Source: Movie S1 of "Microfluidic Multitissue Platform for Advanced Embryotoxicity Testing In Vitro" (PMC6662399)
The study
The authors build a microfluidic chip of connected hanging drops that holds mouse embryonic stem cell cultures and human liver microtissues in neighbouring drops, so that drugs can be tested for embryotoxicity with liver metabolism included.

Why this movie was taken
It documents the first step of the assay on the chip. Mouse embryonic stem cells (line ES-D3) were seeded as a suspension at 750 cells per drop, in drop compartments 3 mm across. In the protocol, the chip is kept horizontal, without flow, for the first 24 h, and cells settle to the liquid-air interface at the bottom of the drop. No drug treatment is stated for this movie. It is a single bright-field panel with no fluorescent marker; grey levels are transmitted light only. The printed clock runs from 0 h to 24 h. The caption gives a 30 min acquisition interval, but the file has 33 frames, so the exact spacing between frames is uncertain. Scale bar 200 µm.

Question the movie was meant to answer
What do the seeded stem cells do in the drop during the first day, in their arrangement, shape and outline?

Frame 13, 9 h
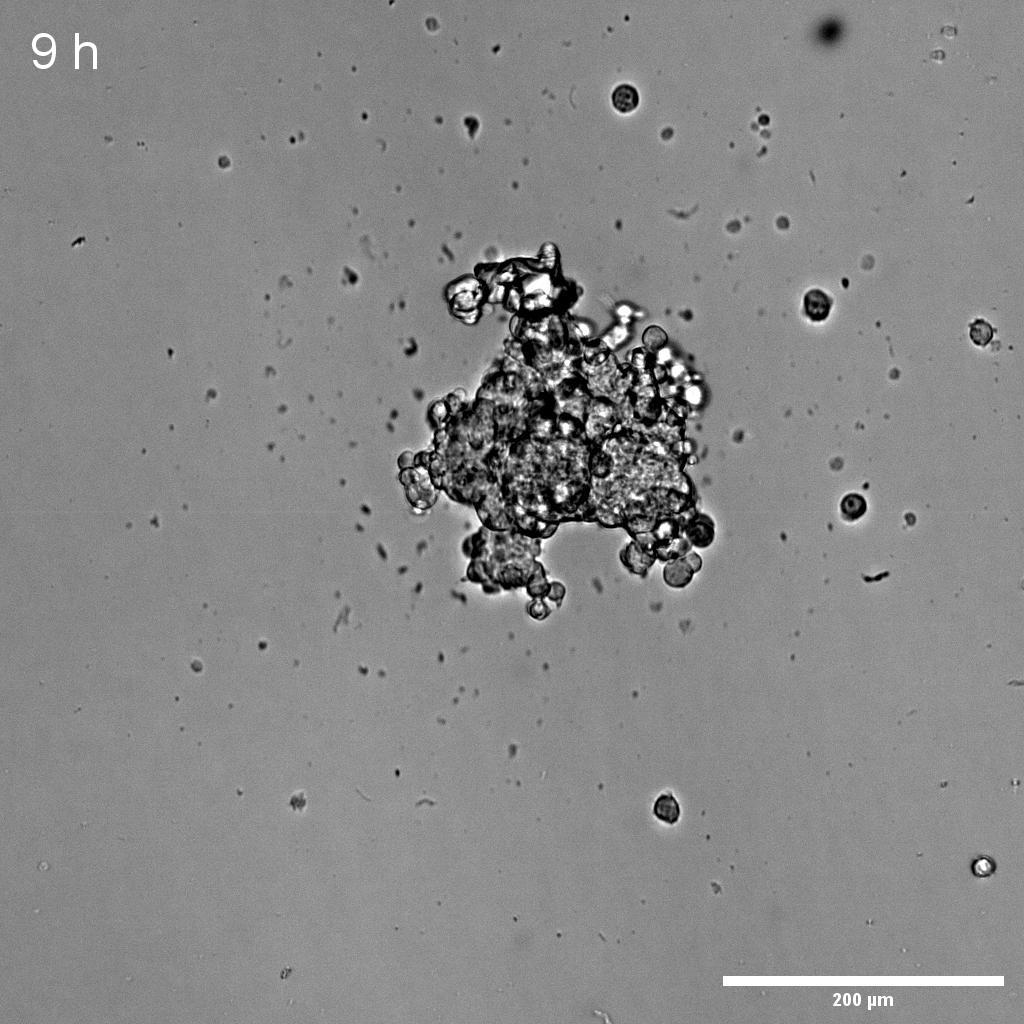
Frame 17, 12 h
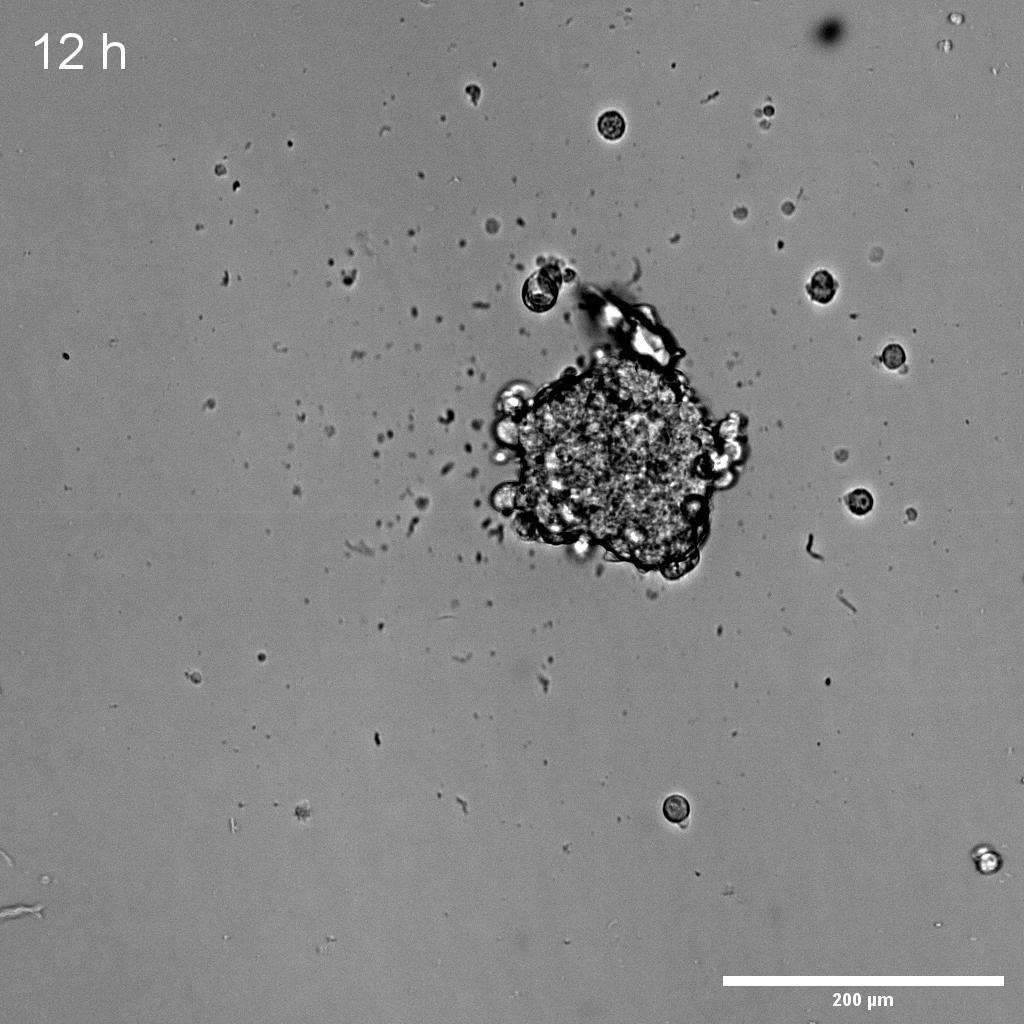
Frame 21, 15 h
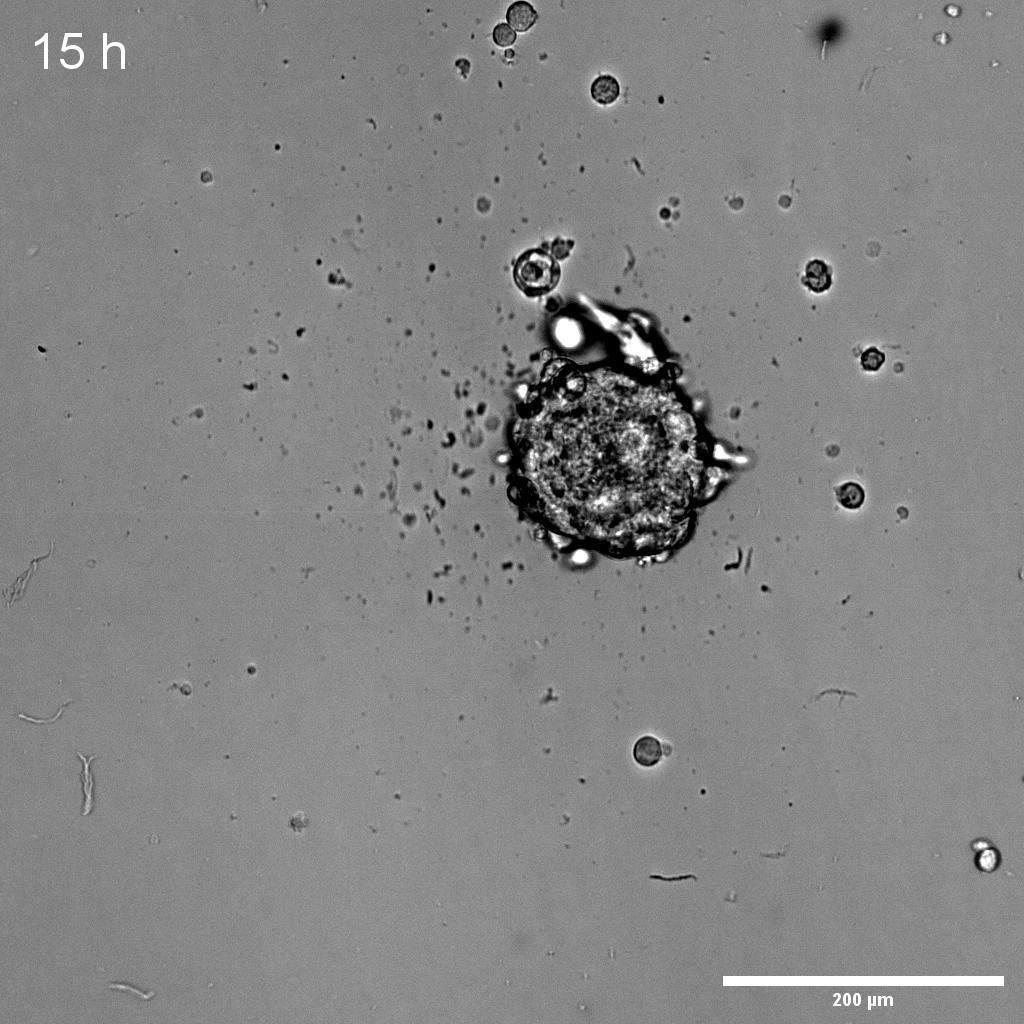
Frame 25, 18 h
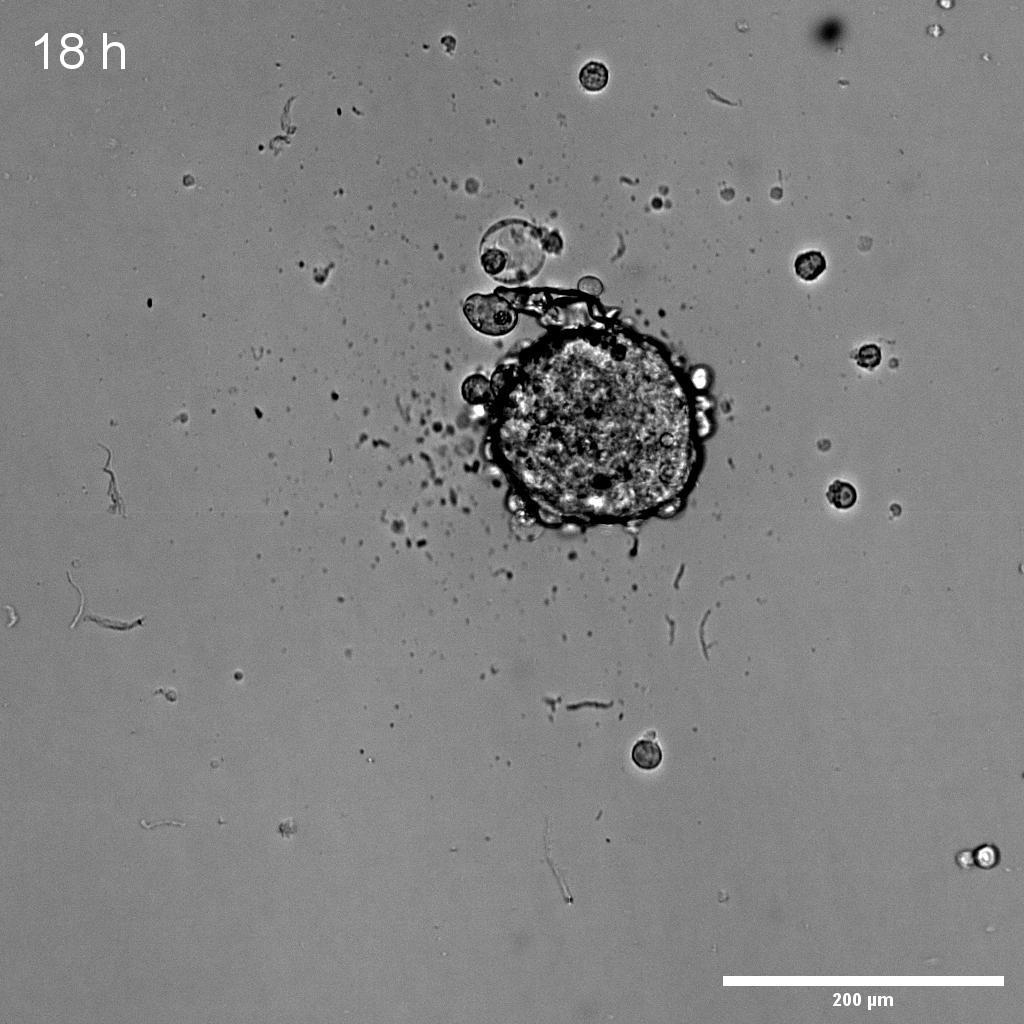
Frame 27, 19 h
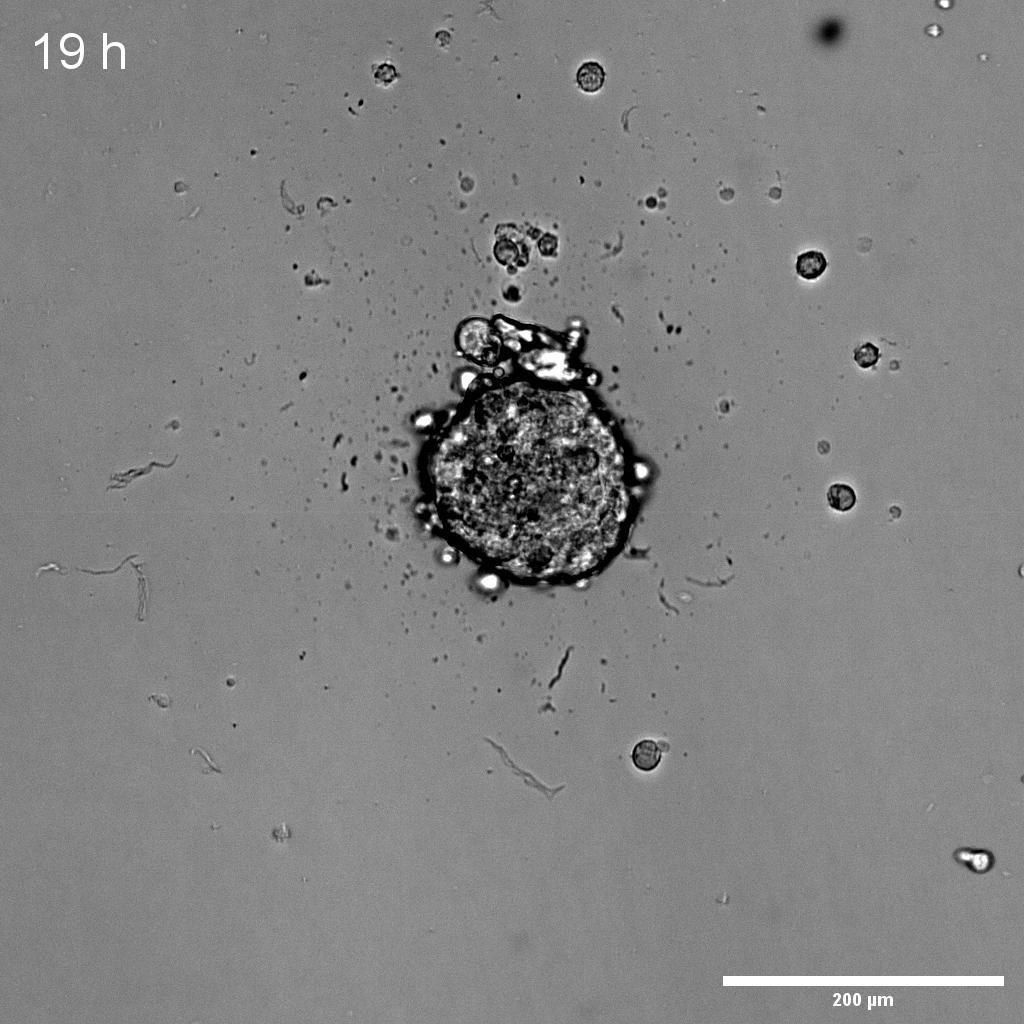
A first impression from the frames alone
A clump left behind by the compacting tissue inflates into a thin-walled cyst and then collapses within about one frame step. In the frames, a few cells lie at the fragment's far end at 9-11 h, while the tissue neck behind them retracts into the body. By 12 h the clump is separate. It becomes ring-like by about 13 h, grows over about 5 h to nearly 50 µm with clear contents and a compact body on one side, and has collapsed by frame 26, leaving cell-like remnants that stay in place to 24 h. Inference: oncotic or osmotic swelling of dying cells is the simplest reading. A sealed shell that pumps in fluid, as in blastocoel-like cavitation, could also give slow inflation, an eccentric inner body and sudden collapse. Loss of contact with the collective came before the swelling, so detachment may be the trigger.

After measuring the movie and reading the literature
A stray stem-cell clump swells, then collapses
In one movie, one small group of mouse stem cells left outside the forming embryoid body swelled into a clear sphere about 47 µm across over roughly six hours and then collapsed between two frames, for reasons the movie cannot show.

The cause of this event is untested: there is one example in one movie, no death dye, no membrane label and no other first-day movie. What can be said is what happened.

During the first day almost all cells in this drop gather into one ball. A few stay outside, beside a refractile non-cellular fragment. One small group rounds up, becomes a clear-walled sphere with a compact body on one side, and is gone as a sphere between frames 25 and 26.

The swelling is real. Outer-edge fits give 27 µm at frame 17, 34 µm at 21, 39 µm at 22 and 47 µm at 25, about fivefold in apparent volume over six hours. Frames 19-21 are not monotonic and frame 19 is defocused, so the firm part is frames 21-25. None of five isolated cells inflated like this; four ended smaller and one rose by under 2 µm before falling. That argues against a magnification change or a general osmotic shift. After the collapse a beaded arc and a round body remain, and the body stays 18-20 µm wide to the end.

The origin needs correcting. The obvious clump at the fragment's tip at 9 h most likely stays attached. The cyst traces by eye to cells on the upper edge, a pair in frame 16 and one body in frame 17. Separation and first swelling fall within one or two frames, so order cannot show cause. The five non-swelling cells are single cells and the attached clump is poorly measured, so detachment as trigger is unsupported rather than disproved.

The simplest inference is swelling of failing cells followed by rupture: the rim fades, loss is abrupt, and the sphere does not return in seven further frames. One neighbouring cell at frames 28-29 may be a second lytic event. Against it, the inner body persists, the wall has nodules and the interior is textured.

Frames 21-22 resemble a cell inside another cell's vacuole (compare), but a cell lying over a sphere would look the same. A fluid-pumping shell is less likely: reported spontaneous cysts arise from 8-16-cell aggregates in special medium.

The nearest known result opened is cell swelling before membrane failure in necrosis. What is left is one more instance, in a new setting. The paper uses Movie S1 only to show embryoid-body formation, and Figures 3 and 5 skip this window. Movies S2 and S3 show later stages. This is one event, clearly seen, and probably ordinary cell death.

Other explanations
(a) Cell-in-cell (entosis-like) structure whose vacuole swells and whose host ruptures: about 13%. For: two bodies in frame 16 become one envelope by 17-19; target figure in frames 21-22; inner body persists. PMC10907354 describes crescent host, large vacuole, and release of some inner cells. Against: a cell lying above or below a sphere projects the same way; 0.75 h sampling; n = 1; no membrane label.
(b) Multicellular shell pumping fluid, blastocoel-like: about 8%. For: slow growth, eccentric body, wall nodules. Against: apparently begins from about two cells within 12 h of seeding; no re-expansion; wall cells not resolved.
(c) Giant macropinocytic vacuole (methuosis-like): about 8%. Morphology fits; no vesicle fusion seen and no inducer stated.
(d) Focus change, or a different object drifting in during frames 13-18: about 11%. The late growth (frames 21-25) and collapse do not depend on this, but the early growth and the origin do.
DETACHMENT AS TRIGGER: not supported. 0 of 5 detached single cells inflated; they are single cells, not clumps, so this is a partial test. One attached rounded clump of about 35 µm coexists, but its fits are poor (19-83% of fit points inlying) and fall from 39.8 to 32.5 µm as focus improves, so it is neither a proven second inflation nor a proven non-inflating control.

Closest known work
Nearest, passages opened: PMC10657445. Same: cell swelling precedes membrane permeabilisation in several necroses. Different: MEFs, chemical or hypotonic triggers, dye readouts. Left as new here: only one bright-field instance beside a first-day mouse ES-cell aggregate, with cause untested.
PMC5752838 (passages opened): review of membrane changes in programmed death, including explosive rupture in necroptosis; no stem-cell clump.
PMC3118192 (passages opened): methuosis, fluid vacuoles displacing cytoplasm and ending in rupture; drug-treated glioblastoma cells.
PMC10907354 (passages opened): entosis review; crescent host, large vacuole, release of some inner cells; mostly tumour cells.
PMC8230544 (passages opened): review of 8-16-cell aggregates detaching and forming free-floating blastocyst-like cysts; dedicated two-phase reprogramming medium.
Ten searches (21-23, 26-28, 33-36) returned no title or opening describing this event in a first-day ES-cell drop; they cover open titles and abstracts only.

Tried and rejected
Darkest-ring radius locked on to inner edges and was replaced by outer-edge fits. A check returned no output and was rerun in simpler form. Fits to the attached clump are poor, especially frames 24-25, and include defocus halo earlier; no growth claim is made. The inner-body fit at frame 23 missed its target and is unused. Volume steps as a test of pumping: uninformative, with frame 24 occluded. Detachment as trigger: not supported. Not run for lack of suitable data: death dye, membrane label, ouabain or osmolarity, deliberate detachment, repeat drops.

